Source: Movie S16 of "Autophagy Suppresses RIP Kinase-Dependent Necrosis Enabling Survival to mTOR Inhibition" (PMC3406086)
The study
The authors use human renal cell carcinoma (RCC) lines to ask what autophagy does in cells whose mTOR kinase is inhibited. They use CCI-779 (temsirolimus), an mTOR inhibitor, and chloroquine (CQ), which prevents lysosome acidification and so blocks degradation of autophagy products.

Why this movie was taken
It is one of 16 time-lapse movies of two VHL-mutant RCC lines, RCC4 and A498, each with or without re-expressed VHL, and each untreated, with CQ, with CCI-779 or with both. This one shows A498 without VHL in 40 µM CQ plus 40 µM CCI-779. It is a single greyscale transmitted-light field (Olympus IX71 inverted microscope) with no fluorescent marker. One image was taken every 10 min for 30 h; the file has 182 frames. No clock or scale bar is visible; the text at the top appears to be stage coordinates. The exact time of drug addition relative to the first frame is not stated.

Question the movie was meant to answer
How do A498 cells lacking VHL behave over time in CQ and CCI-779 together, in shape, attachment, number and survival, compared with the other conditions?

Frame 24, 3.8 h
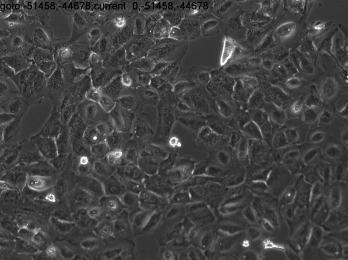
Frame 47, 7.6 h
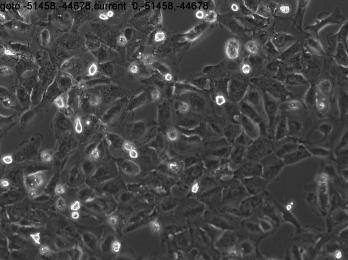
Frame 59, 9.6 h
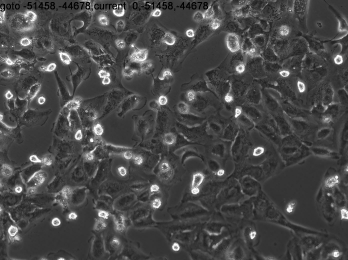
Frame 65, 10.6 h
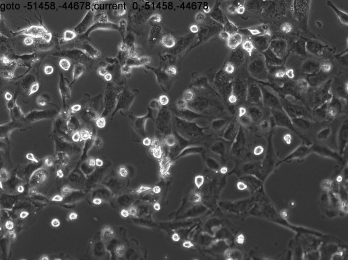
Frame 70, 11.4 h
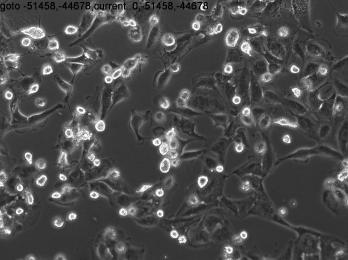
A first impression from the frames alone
The sheet buffers scattered death for hours, then opens abruptly. Seen: refractile bodies increase steadily from about 3.3 h, yet survivors keep most substrate covered until about 8 h. Bare area then grows quickly by 9.6-10.6 h and a strained bridge tears at 9.9 h. The notes give about 4% to 8% bare by 8 h, then about 20% at 11 h, and report a similar early scatter with CQ alone without sheet loss. Inference: the combination may mainly remove the survivors' ability to close gaps, rather than only raising the early death rate. Sheet collapse would then be a threshold phenomenon.

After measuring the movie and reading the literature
Drugged kidney-cancer cell sheet holds, then opens
In one filmed sheet of kidney cancer cells given two drugs together, scattered cells round up for about eight hours while little bare dish appears; then bare area grows much faster, at the same time as cells start rounding up faster, so a separate failure of the surviving cells is possible but not proven.

Scattered A498 cells round up from about 3 h in chloroquine plus CCI-779, yet the sheet stays nearly continuous until about 8 h. That description holds for this one field. Bare substrate is 2% at 3 h, 6% at 7.8 h, 20% at 10.7 h and 62% at 30 h. A two-line fit breaks at 8.4 h at all three thresholds, and at 7.9-9.4 h in all four half-fields; slopes are 0.67 and 5.5% of the field per hour. The strained bridge tears between frames 60 and 61 but exposes only about 0.8% of the field.

Why it opens is less clear, and no test here reaches the cause. The first reader's refutation test goes partly against the idea: rounding also accelerates. From 6-8 h to 8-10 h, refractile area grows 3.7 times faster and bare area 4.7 times faster, and the refractile break comes first, at 7.1 h. Stricter body counts rise less, 7 to 12 per hour. Faster rounding may therefore explain most of the first jump.

It does not easily explain what follows. Bare area doubles from 30 to 62% after the body count levels off. Intact sites hit by a collapse show a gap an hour later in 3 of 34 cases early and 16 of 36 late. Random late points open almost as often, 31%, so the weakness is general and not confined to collapse sites. These events share gaps, late bodies clump, and the p values are too small.

The proposed loss of gap closure is not what changes first. Re-covered area is level across 8 h, near 1% per hour, while opened area rises from 2.2 to 5.0%. Size-matched gaps close alike in the combination and in chloroquine alone before 8 h, then diverge, though small counts and one later interval disagree. I favour faster rounding plus retraction of survivors, at about even odds; active retraction is inferred.

Sheets open in 3 of 3 combination movies and 0 of 3 A498 controls. The sharp break is seen in 1 of 3 combination movies, and A498 with VHL shows no rise in gaps per collapse, 6/27 then 7/26. A general threshold is therefore not supported.

The paper reports the death and one still per condition. The nearest paper opened describes holes, tearing of strained cells and clumping in contractile smooth-muscle sheets. What is left is timing in a drug-killed sheet. A death dye and a contractility block in replicate fields would decide.

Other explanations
1. Faster rounding alone explains the opening (about 30%). For: refractile growth rises 3.7 times against 4.7 times for bare growth at 8-10 h, and breaks earlier (7.1 h); loosely linked bodies give only a 1.5-fold rise in area per body. Against: bare area goes from 30% to 62% after the body count levels off; far-from-collapse points open more late.
2. Loss of gap closure is the main change, as the first reader proposed (about 15%). For: edge closing falls from 1.3 to 0.9 px/h while CQ alone is 2.9-3.4 px/h at 8-12 h; gaps of 200-1,500 px shrink within 1 h in 26% of 68 observations at 8-13 h, against 83% of 24 in CQ alone. Against: total re-covered area does not fall at 8 h (0.98 then 1.06 %/h); before 8 h the combination and CQ alone re-cover equally (27 and 30% per h, n=41 and 25); at 13-18 h only 33% of 15 CQ-alone observations shrink. Observations repeat the same gaps. The direct test, laser ablation, cannot be run here.
3. Slack used up, a geometric threshold (contributor, not separable). At 1-3 previous neighbouring collapses, gaps follow in 1/18 early and 6/14 late, which argues against a purely local count threshold; but another detector setting gives only 2/16 and 4/15.
4. A timed drug effect on all cells (compatible with the best explanation; untested).
5. Segmentation, drift or focus artefact (under 3%): stable over thresholds, small jitter, visible by eye.

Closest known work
PMC10008632 (opened in passages), nearest: smooth-muscle sheets open by contractility-driven holes; strained cells over a hole tear off, cells retract, clusters round up. Same order of hole, strained strand, tear and clump. Differs: no drug or cell death, another cell type, mechanics modelled. What is left as new is only the timing in a drug-killed A498 sheet.
PMC3406086 (opened; source): same cells and drugs, RIPK-dependent necroptosis, endpoint stills; no sheet kinetics in what I read.
Not opened, abstract opening only: PMC11525174, monolayers withstand large deformation; differs, mechanical rupture without a drug. PMC11472926, switch from isolated to clustered apoptosis speeds larval cell removal in Drosophila; differs, tissue replacement. PMC7810754, neighbours seal extrusion sites by lamellipodia and purse-string. PMC5922352, PMC7281213, PMC8699234: temsirolimus and A498 adhesion, RCC autophagy review, CQ plus mTOR inhibitor; none of the openings mentions sheet opening.

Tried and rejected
Simple exponential growth of bare area (SSE 315 against 20). Bridge tear as the cause (0.8% of the field). Stage drift, duplicated frames and threshold choice. A sudden fall in closing at 8 h (not seen). Edge-closing velocity was judged biased by gap size, so matched 200-1,500 px gaps were compared. Random-site controls were added and showed that late gaps are not specific to collapse sites. An eightfold rise was my first headline; 2 h bins give 4.7 times, so it is now quoted only as the fit result. The CQ body detector picks up bright cell edges as the background changes, so late CQ counts were not used as deaths.

